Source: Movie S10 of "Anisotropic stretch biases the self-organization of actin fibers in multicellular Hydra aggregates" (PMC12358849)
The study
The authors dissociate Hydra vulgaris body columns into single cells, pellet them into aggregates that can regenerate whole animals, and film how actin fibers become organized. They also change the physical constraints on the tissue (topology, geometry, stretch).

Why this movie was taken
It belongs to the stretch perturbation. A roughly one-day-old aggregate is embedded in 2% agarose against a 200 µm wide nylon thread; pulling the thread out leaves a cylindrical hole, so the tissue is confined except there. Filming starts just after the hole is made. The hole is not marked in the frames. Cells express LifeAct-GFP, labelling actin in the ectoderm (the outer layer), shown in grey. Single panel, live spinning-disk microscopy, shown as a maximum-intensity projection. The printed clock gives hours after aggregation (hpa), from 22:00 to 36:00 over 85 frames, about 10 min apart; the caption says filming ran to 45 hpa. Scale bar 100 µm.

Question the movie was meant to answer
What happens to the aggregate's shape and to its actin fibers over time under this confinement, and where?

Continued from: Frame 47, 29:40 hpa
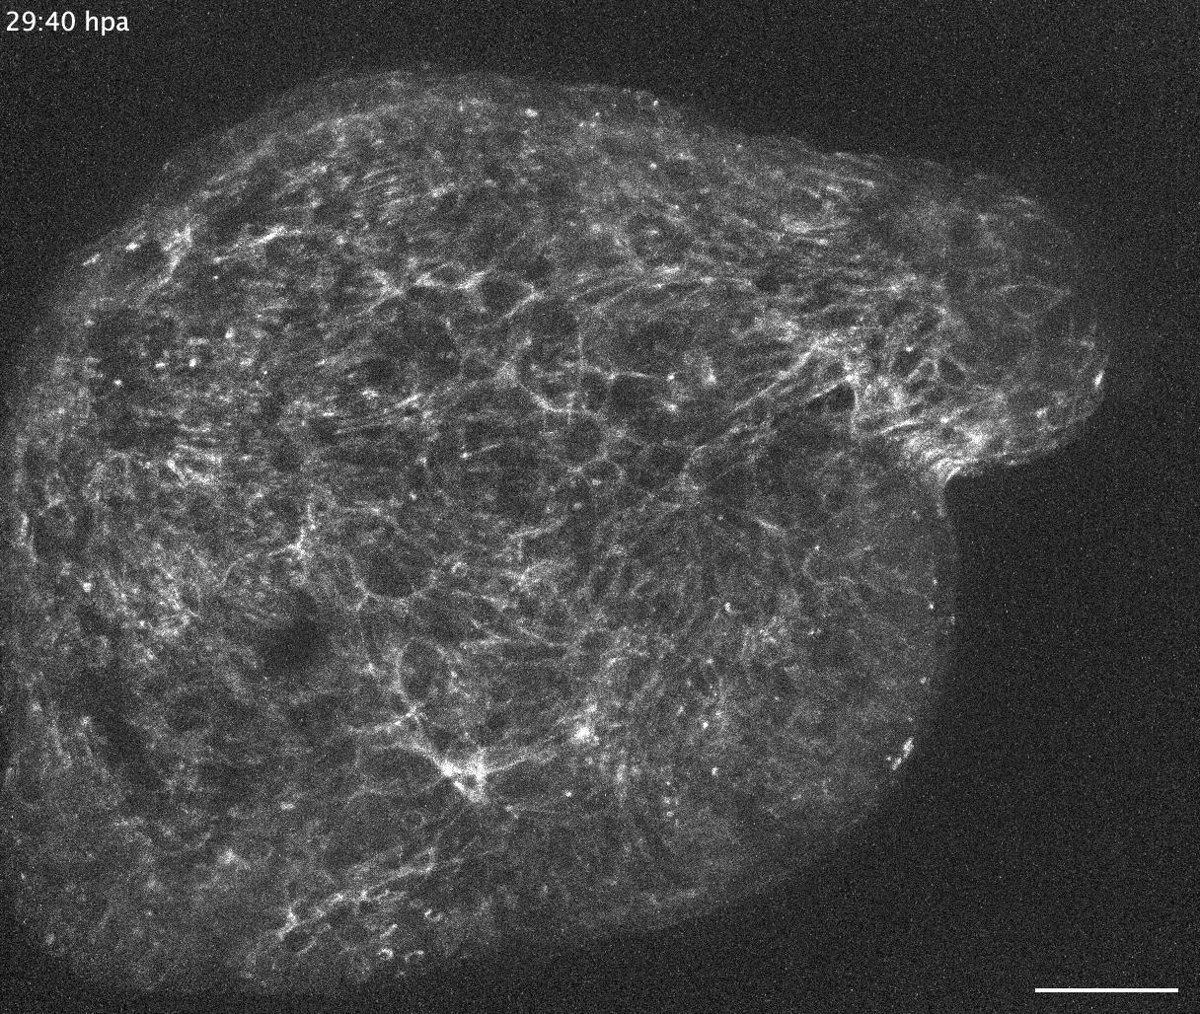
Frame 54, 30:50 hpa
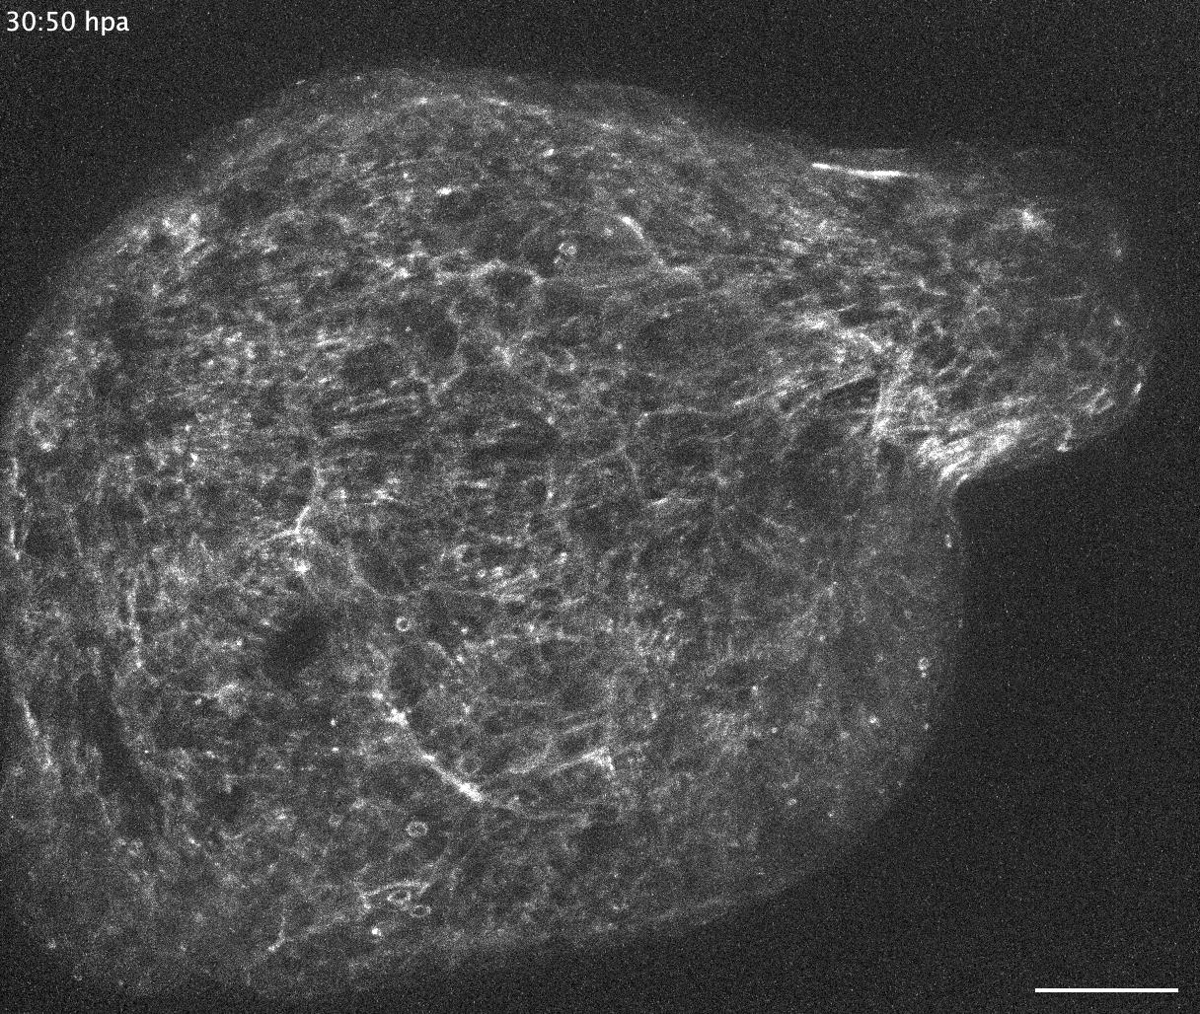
The aggregate repeats its extend-and-retract cycle, and this time only the finger takes part. The finger advances about 35 µm by 30:10, begins to draw back at 30:20, has retreated some 55–60 µm by 30:30, then regains more than half of that by 30:50. The body does not shrink during this stroke, unlike at 29:20; it refills slowly, by about 2% of its area over the interval, and approaches its size before 29:20. This retraction is therefore best explained by muscle contraction and relaxation, with fluid kept inside, while the slow body refilling fits osmotic uptake after an earlier partial leak.

Ectodermal actin follows the cycle. While the finger is long, fine parallel fibers span much of the upper body as well as the shoulder, pointing roughly toward the opening. At the retreat they shorten into a mesh, and many are still short at 30:50. The lower flank's bundle persists throughout, so its order survives contraction. A straight cable along the opposite flank fades and returns with extension, suggesting it brightens under tension.

From 29:50 the neck also consolidates a cable running across the finger's axis, possibly a fold or a constricting band. The body's star-shaped focus peaks at 29:50, then thins into a persistent arc, probably as local contraction eases.

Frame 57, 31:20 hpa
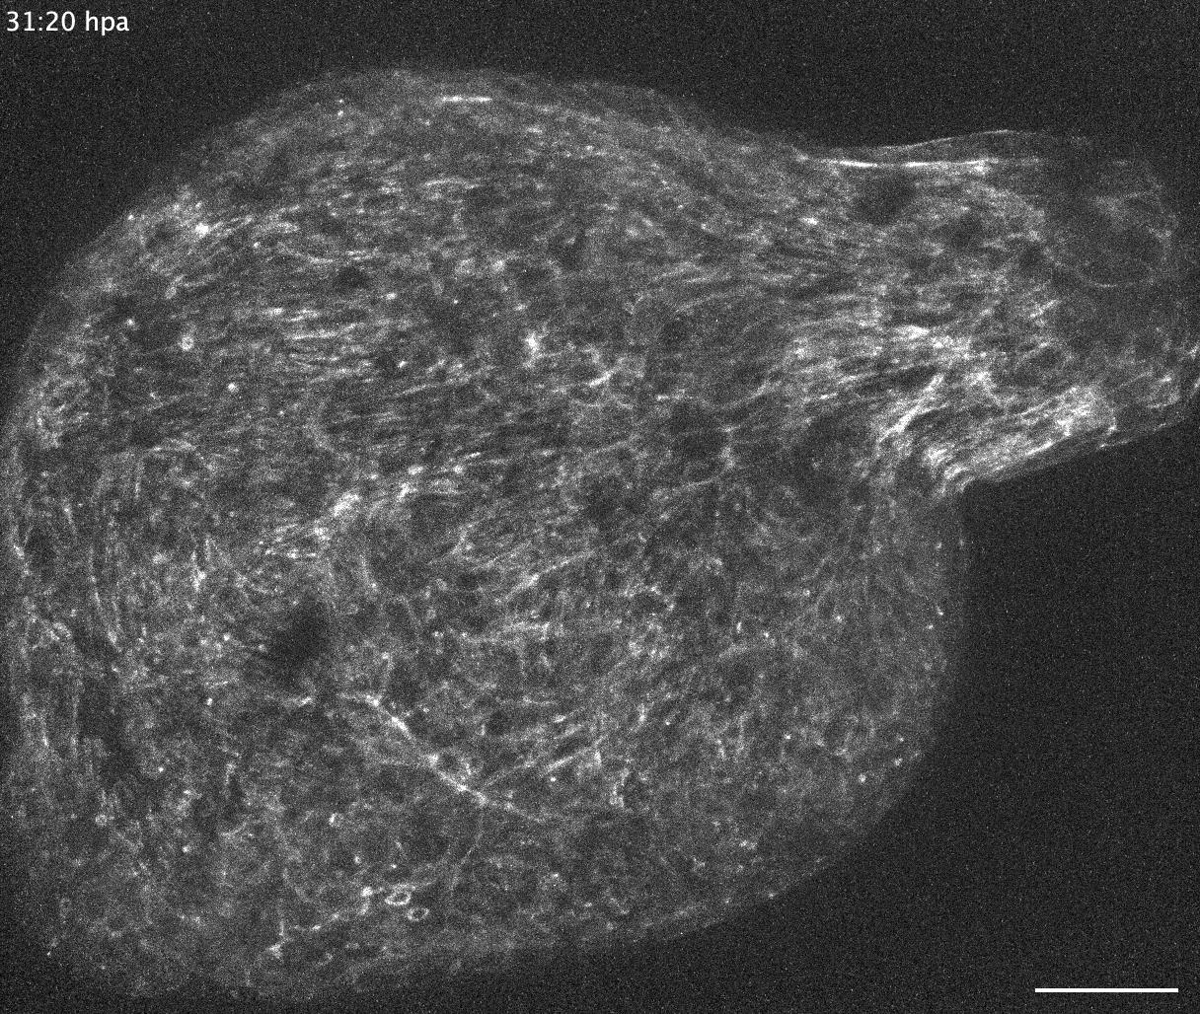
The aggregate extends its finger again, and the ectoderm restretches its fibers into the most continuous order so far. The tip advances roughly 20 µm by 31:00 and reaches the edge of the imaged field by 31:10, so its full length is no longer measured. The body meanwhile keeps enlarging very slightly, so continued fluid uptake, rather than tissue drawn from the body, probably supplies the finger.

By 31:10 the short strands of the contracted state have become long, near-parallel fibers across the upper body, converging through the neck. The lower flank's bundle and the opposite straight cable both lengthen, the cable nearly doubling to about 120 µm, supporting their link to tension. The neck's transverse cable tilts toward the finger's axis, so a fixed constricting band now looks less likely than a fold or bundle that turns with strain.

Order remains regional: the cap stays sparse with a faint rounded contour, far-flank strands follow the margin across the finger's direction, and the lower body remains patchy. The central web loosens, while its arc persists.

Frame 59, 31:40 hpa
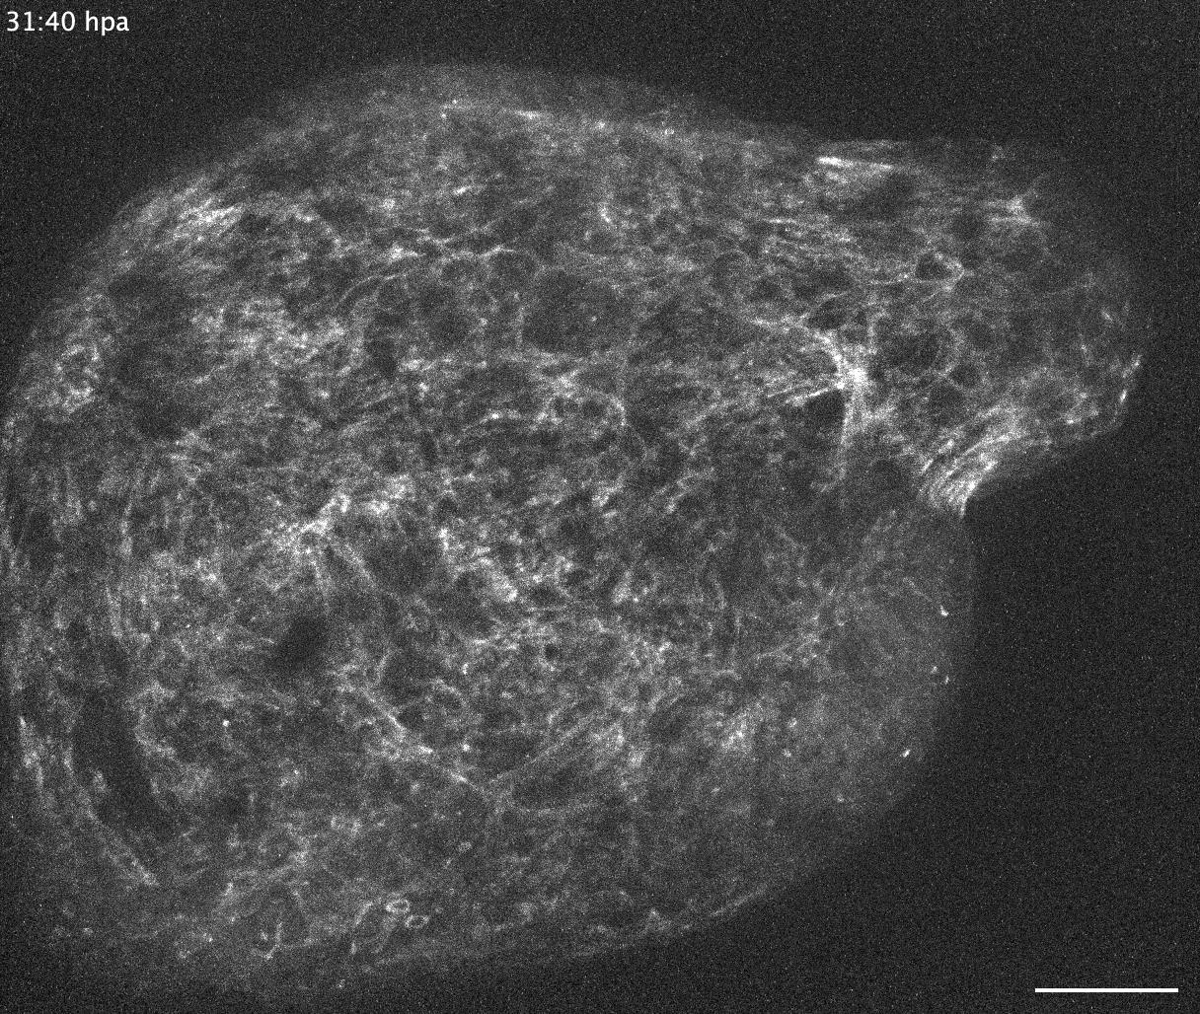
The aggregate pulls its finger back again, apparently by contracting the fibers it had just restretched. The tip retreats about 15 µm by 31:30, while the upper body's long fibers remain, then another 25 µm or so by 31:40, when they give way to short, irregular pieces. The finger's flank cable shortens to roughly half, and the lower bundle becomes shorter and curved but stays parallel.

The confined margin shifts out slightly on several flanks as the finger shortens. This fits tissue or fluid moving back into the body and argues against a leak, which should deflate both.

In the neck, the oblique cable turns back across the finger by 31:30, then gathers into an intense star-shaped focus with arms along and across the axis. It is probably a focus of contraction or a fold that deepens as the tissue shortens. Actin webs around dark, rounded areas reappear in the finger and upper body, while many surface puncta fade, so some of this change may reflect a shift in imaged depth.

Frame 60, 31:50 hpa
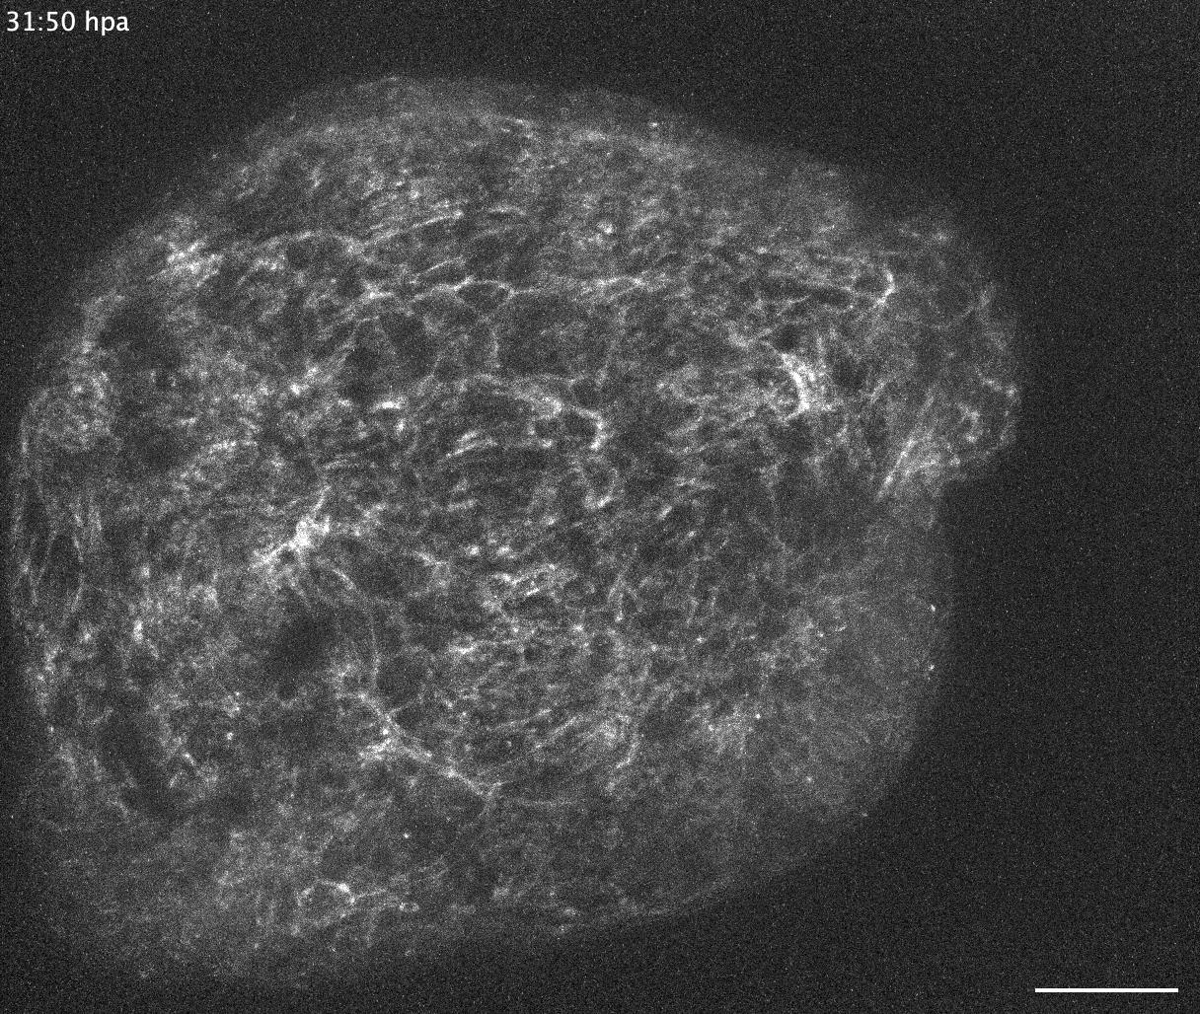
The aggregate completes the withdrawal begun at 31:30 with a second abrupt collapse of its finger: the tip retreats about 90 µm in 10 minutes, matching the 29:20 event, and leaves a blunt cap. As at 29:20, the body draws in too, by roughly 4–17 µm on most flanks and more on the shoulder, and it loses about 6% of its area. The leak argument from 31:40 therefore does not cover this step: tissue returning from the finger should push the body outward, so a rupture with loss of some lumen fluid is likely, probably set off by the contraction that began the withdrawal. Whole-body muscle contraction, with bulging out of the plane, could look the same. No tear or expelled material is visible, but a hole that opened and resealed between frames would be missed.

The ectoderm shortens its actin too. The neck star condenses into a compact curved band carried some 35–40 µm into the body, the opposite flank's cable is lost, and the lower bundle shrinks to a few strands still roughly parallel. Body webs around dark, rounded areas sharpen, probably as slackened tissue contracts or buckles.

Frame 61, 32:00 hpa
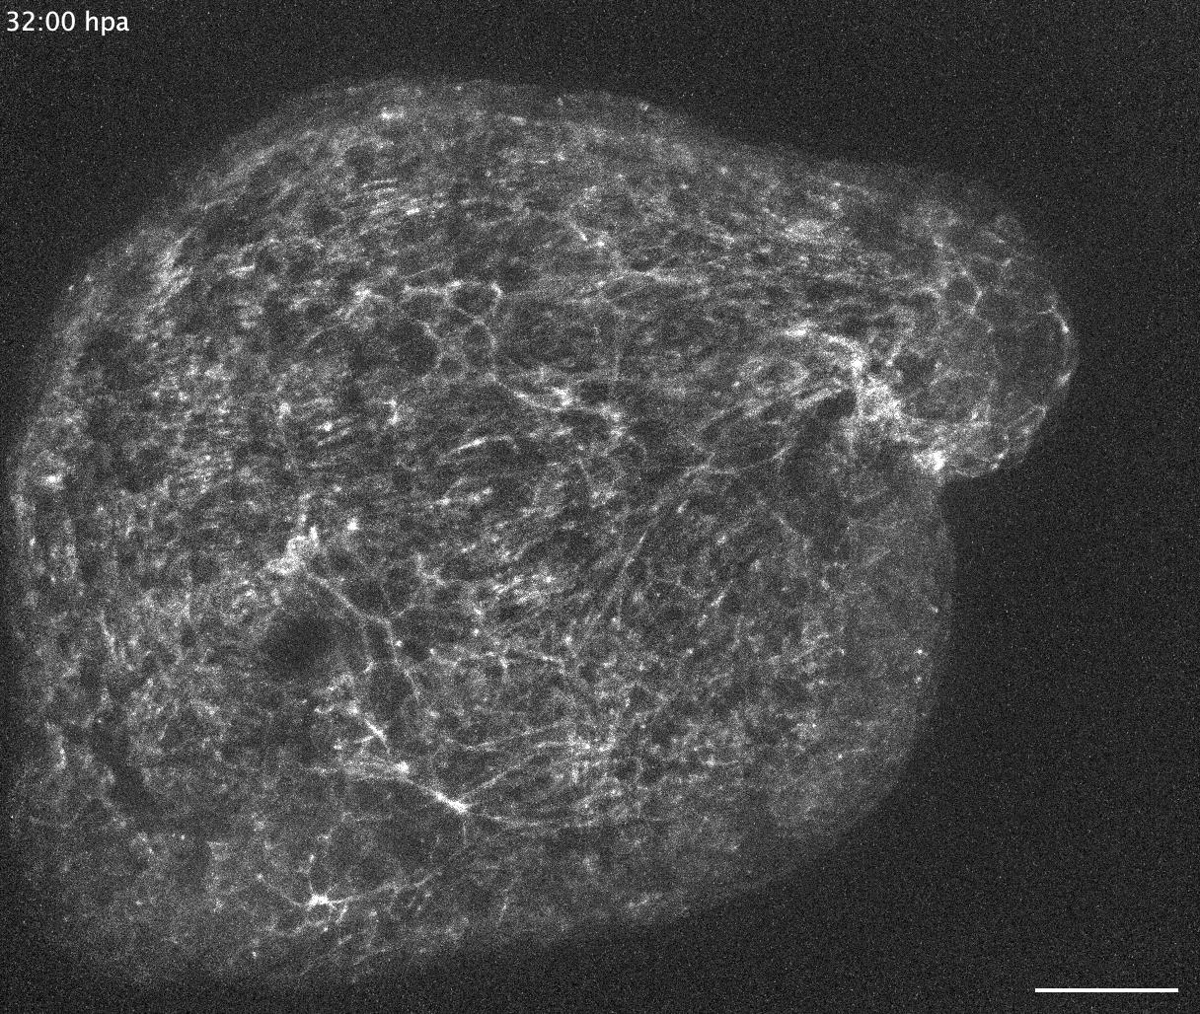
The aggregate is already pushing its finger out again, regaining about 40 µm of the 90 µm collapse within 10 minutes, while the confined outline hardly moves. As after 29:20, the finger's return is far quicker than osmotic refilling and probably reflects muscle relaxing after contraction. The body, though, stays about 5% smaller in area than before the collapse, so the quick return of the finger does not rule out that some lumen fluid was lost.

The neck's actin band rides back toward the opening by roughly 45 µm and broadens, so it probably belongs to the moving tissue, perhaps as a fold, rather than to a fixed ring at the hole. From it, strands splay into the body, and a curved cable about 200 µm long now links the neck with the lower body, as expected if renewed extension tensions this flank. The lower bundle instead loses its parallel strands to a mesh and a compact corner focus, so local contraction probably persists there. In the lower body, a small actin ring gives way to a star-shaped focus, and long strands converge on another, suggesting separate local pulls.

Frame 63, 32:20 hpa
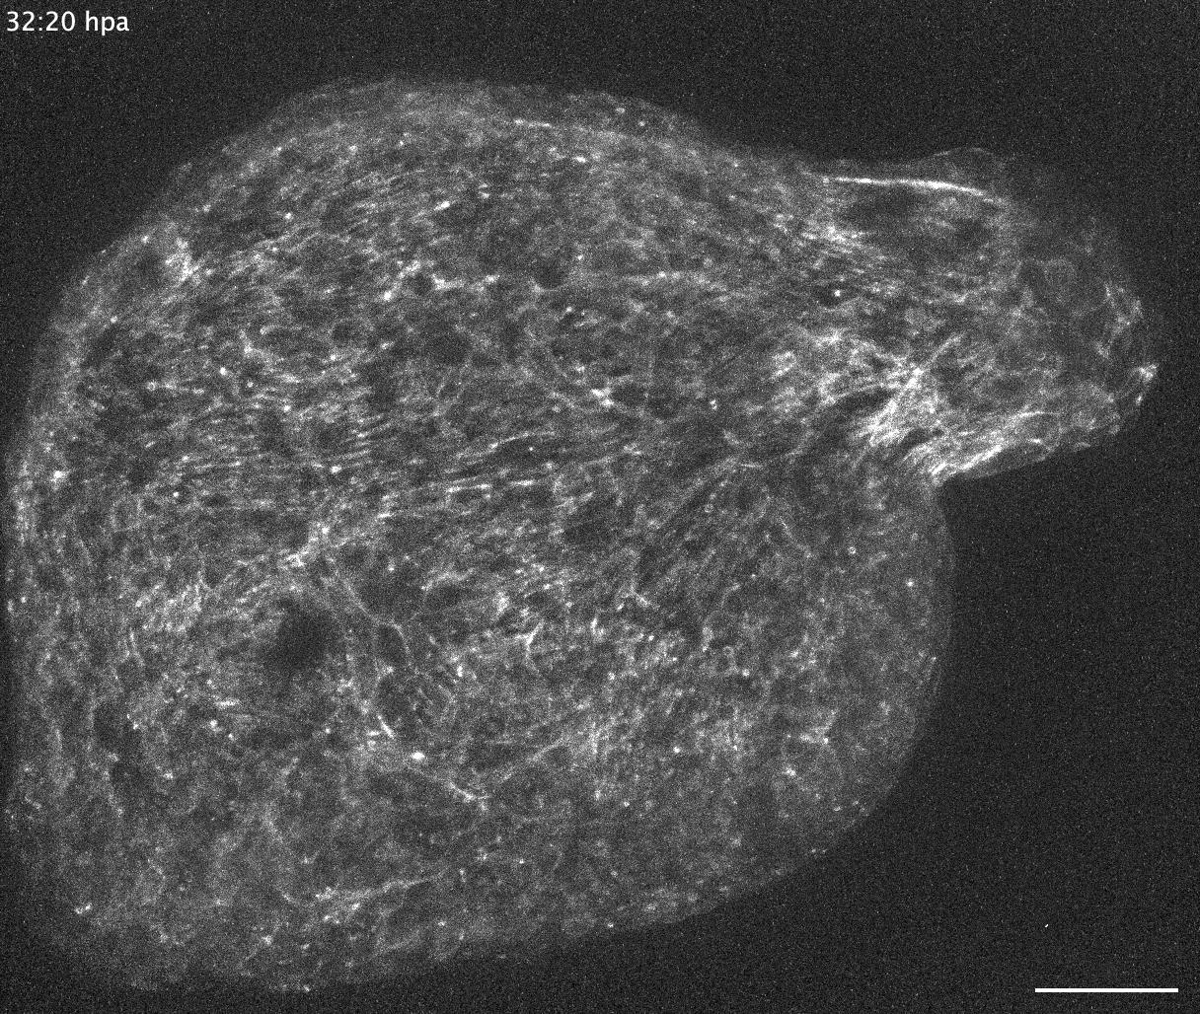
The aggregate re-extends its finger but does not regain its volume. The finger advances about 40 µm by 32:10 and another 20 µm by 32:20, regaining the 90 µm lost at 31:50 within half an hour, which favors relaxation after a muscle contraction. The confined body barely moves, however, and still has about 4% less area than at 31:40. A partial loss of lumen fluid at 31:50, followed by slow refilling, would explain this mismatch; lasting contraction of the body remains an alternative.

The ectoderm recovers its fiber order with the shape. The opposite flank's cable reappears by 32:10 and lengthens to roughly 120 µm, its length before the collapse, and the compact corner focus opens into a lower bundle running along the finger. The neck band spreads into oblique strands. Long, near-parallel fibers now extend across the mid-body toward the opening, while the web and the lower body's star-shaped foci fade, probably as local contractions relax.

The curved cable I linked to renewed tension gives way to finer strands as extension continues, so it was more likely a transient contraction or fold.

